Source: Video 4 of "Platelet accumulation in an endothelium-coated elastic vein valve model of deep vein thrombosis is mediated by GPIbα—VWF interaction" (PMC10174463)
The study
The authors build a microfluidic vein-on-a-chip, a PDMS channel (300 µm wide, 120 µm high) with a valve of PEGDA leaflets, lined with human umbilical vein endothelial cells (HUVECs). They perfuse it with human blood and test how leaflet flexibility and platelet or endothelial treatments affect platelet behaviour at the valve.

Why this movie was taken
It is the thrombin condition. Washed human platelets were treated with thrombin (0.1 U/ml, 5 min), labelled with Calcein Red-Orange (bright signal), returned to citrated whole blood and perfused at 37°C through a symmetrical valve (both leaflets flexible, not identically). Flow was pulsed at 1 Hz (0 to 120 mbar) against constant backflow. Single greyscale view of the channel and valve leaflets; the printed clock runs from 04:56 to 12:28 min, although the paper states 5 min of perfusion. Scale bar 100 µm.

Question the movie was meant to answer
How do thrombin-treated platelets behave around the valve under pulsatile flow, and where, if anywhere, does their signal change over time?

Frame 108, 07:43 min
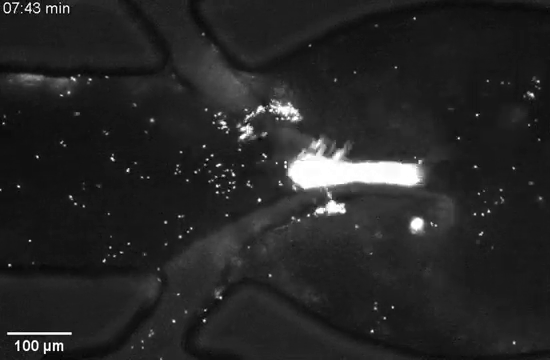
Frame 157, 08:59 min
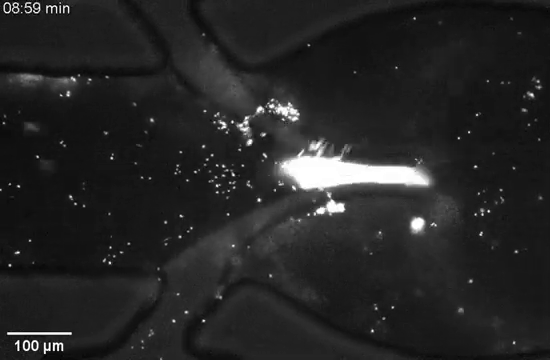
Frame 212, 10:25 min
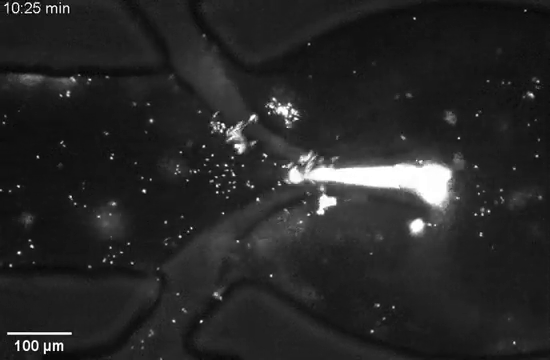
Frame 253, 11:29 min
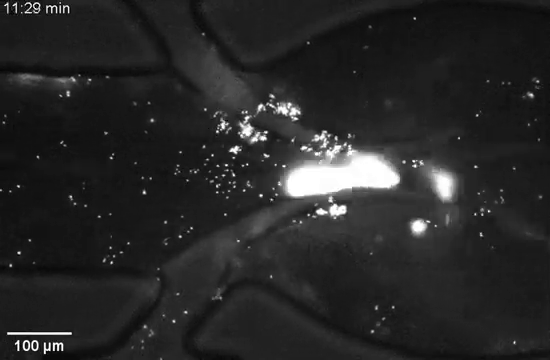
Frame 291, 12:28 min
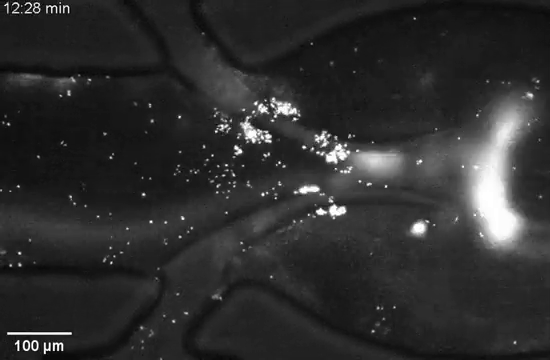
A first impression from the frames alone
The expelled aggregate bows the wrong way for a free body, so it is probably still held at its middle. Seen: in the last frame the expelled aggregate lies across the channel as a crescent. Its middle is nearest the valve and both ends point downstream. Haze runs from about its middle back to a dim patch between the leaflets, and it moves only about 10 µm over the last two frames while blood upstream still streaks. Inference: a free flexible body lying across a central jet should be pushed downstream fastest at its middle. A middle that lags behind its ends suggests a thin platelet or fibrin strand under tension. This would be a tethered intermediate between occlusion and embolization. The alternatives are a chance fold, vortex curling, or the aggregate catching on the roof or floor.

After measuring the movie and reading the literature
Ejected platelet clump may still be leashed
In the last two frames of one movie a platelet clump pushed out of an artificial vein valve hangs across the channel as an upstream-bowed crescent instead of being swept away, probably because something still holds it, but the movie ends before it could be seen to spring back or leave.

When a platelet plug is thrown out of a vein valve, does it let go at once? The last two frames of this movie raise that question and stop. The decisive test, whether the band springs back at the next closure, cannot be run, and nothing identifies a strand or gives depth.

What is seen, once in 30 openings. In frame 289 the plug is a long body reaching from the valve gap. In 290-291 it lies across the channel as a crescent about 200 µm tall, bowed 26-30 µm towards the valve. A dim stub remains where the plug's upstream end lay, and haze runs from it to the band. The haze is not glare: the downstream side is far darker at equal distance. The middle moved 11 µm, but the lower arm swung 19-31 µm while the upper arm moved slightly back. The still point is level with the haze, in the band's upper third. The body looks hinged off-centre rather than held at its middle.

Why it is probably held. Of 131 moving objects present before openings, only one place stayed covered through both open frames, and the plug itself covers it. One large free clump in this zone left within a frame. In 8 of 8 earlier openings with a dim middle, the far end was drawn back at the next closure. In Video 5, one of five other movies, a mass swings on a bright stalk through 22 cycles. The crescent appears in none of the five.

What speaks against it. The final link is dimmer than any of the eight that withdrew, and the dark gap is 45-57 px against 5 px in frame 133. Haze faded 8-10% in one frame, and the saturated area fell by about a third. The neck may have been failing or already broken. Most free objects were also much smaller than the band. Shape is weak evidence, since the far end was hooked or forked earlier while attached. Contact with roof or floor remains possible. The printed clock disagrees with the stated 1 Hz about 15-fold, so no speed is safe.

Print. The paper says masses 'remained anchored' and plots area; Figure 3A stops at the two-lobed plug, and Supplementary Figures S1 and S2 show only bar charts. The nearest independent result is the group's earlier chip, where tip aggregates detach at a critical size.

Verdict: observation confirmed with corrections. Held somewhere, about 70%; through the haze, about 50%. Tension and strand composition are untested.

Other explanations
1. Just broken free and leaving slowly (about 15%). For: long dim gap, fading haze, creep, loss of bright area. Against: 0 of 130 unobstructed free objects stayed put across the two open frames, though most were much smaller than this band.
2. Caught on roof, floor or leaflet tip (about 15%). For: blurred band, unknown depth, tips close by. Against: the arm nearest the lower tip moved most, so that tip is not the anchor. Roof or floor contact near y=153 is not excluded.
3. Chance fold or vortex shaping. This can explain the curvature while something else explains the staying. Far ends were already hooked (frames 175, 216) or forked (263) while attached, so the bow by itself is weak evidence for a central tether.
4. Haze as smear, glare or compression residue. Glare fails the mirror test; haze rows were re-encoded. Smear may contribute; exposure time is unknown.
5. Stub as an unrelated deposit: less likely, because its left edge matches the plug's upstream end in the two preceding open phases.

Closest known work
PMC10174463 (opened): same movie; masses stay anchored to leaflets. New here: necking and the one expelled, upstream-bowed body.
PMC7497694 (opened at matching passages): nearest independent result. On the group's earlier chip under pulsed flow, a platelet aggregate at stiff leaflet tips grows to a critical size, detaches (93 s in the example) and reforms. Same growth-then-loss sequence; a still-held intermediate was not described in the passages read.
PMC12520524 (opened at matching passages): cyclic fatigue rupture of fibrin clots as a route to emboli. Same general idea of progressive failure, different material and no valve.
PMC12687593 (abstract only, from search): simulated reversible VWF-platelet aggregates; no valve.
Left as new: a single two-frame example of a possible held stage before embolism.

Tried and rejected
Strobing (each frame from a different beat): unlikely, clusters drift smoothly over frames 284-288.
Duplicated last frame: rejected, mean difference 4.21 with real motion.
Slow motion as proof of holding: rejected alone, because earlier plateaus of the attached plug also barely move; the free-object comparison is the useful one.
A check extents: late proximal values near 240 and closed distal values near 540 include other clusters and were not used. In a check, openings after 174 whose left edge is 314-327 include a leaflet deposit, so their link minima were left out of the 8-of-8 count.
'Held at its middle': weakened; haze and null both lie in the upper third.
My earlier statement about 'ten beats' of precedent was wrong and is replaced by the measured 8 of 8.
Fibrin: not testable; citrated blood argues against it, but carried-over thrombin is not excluded.

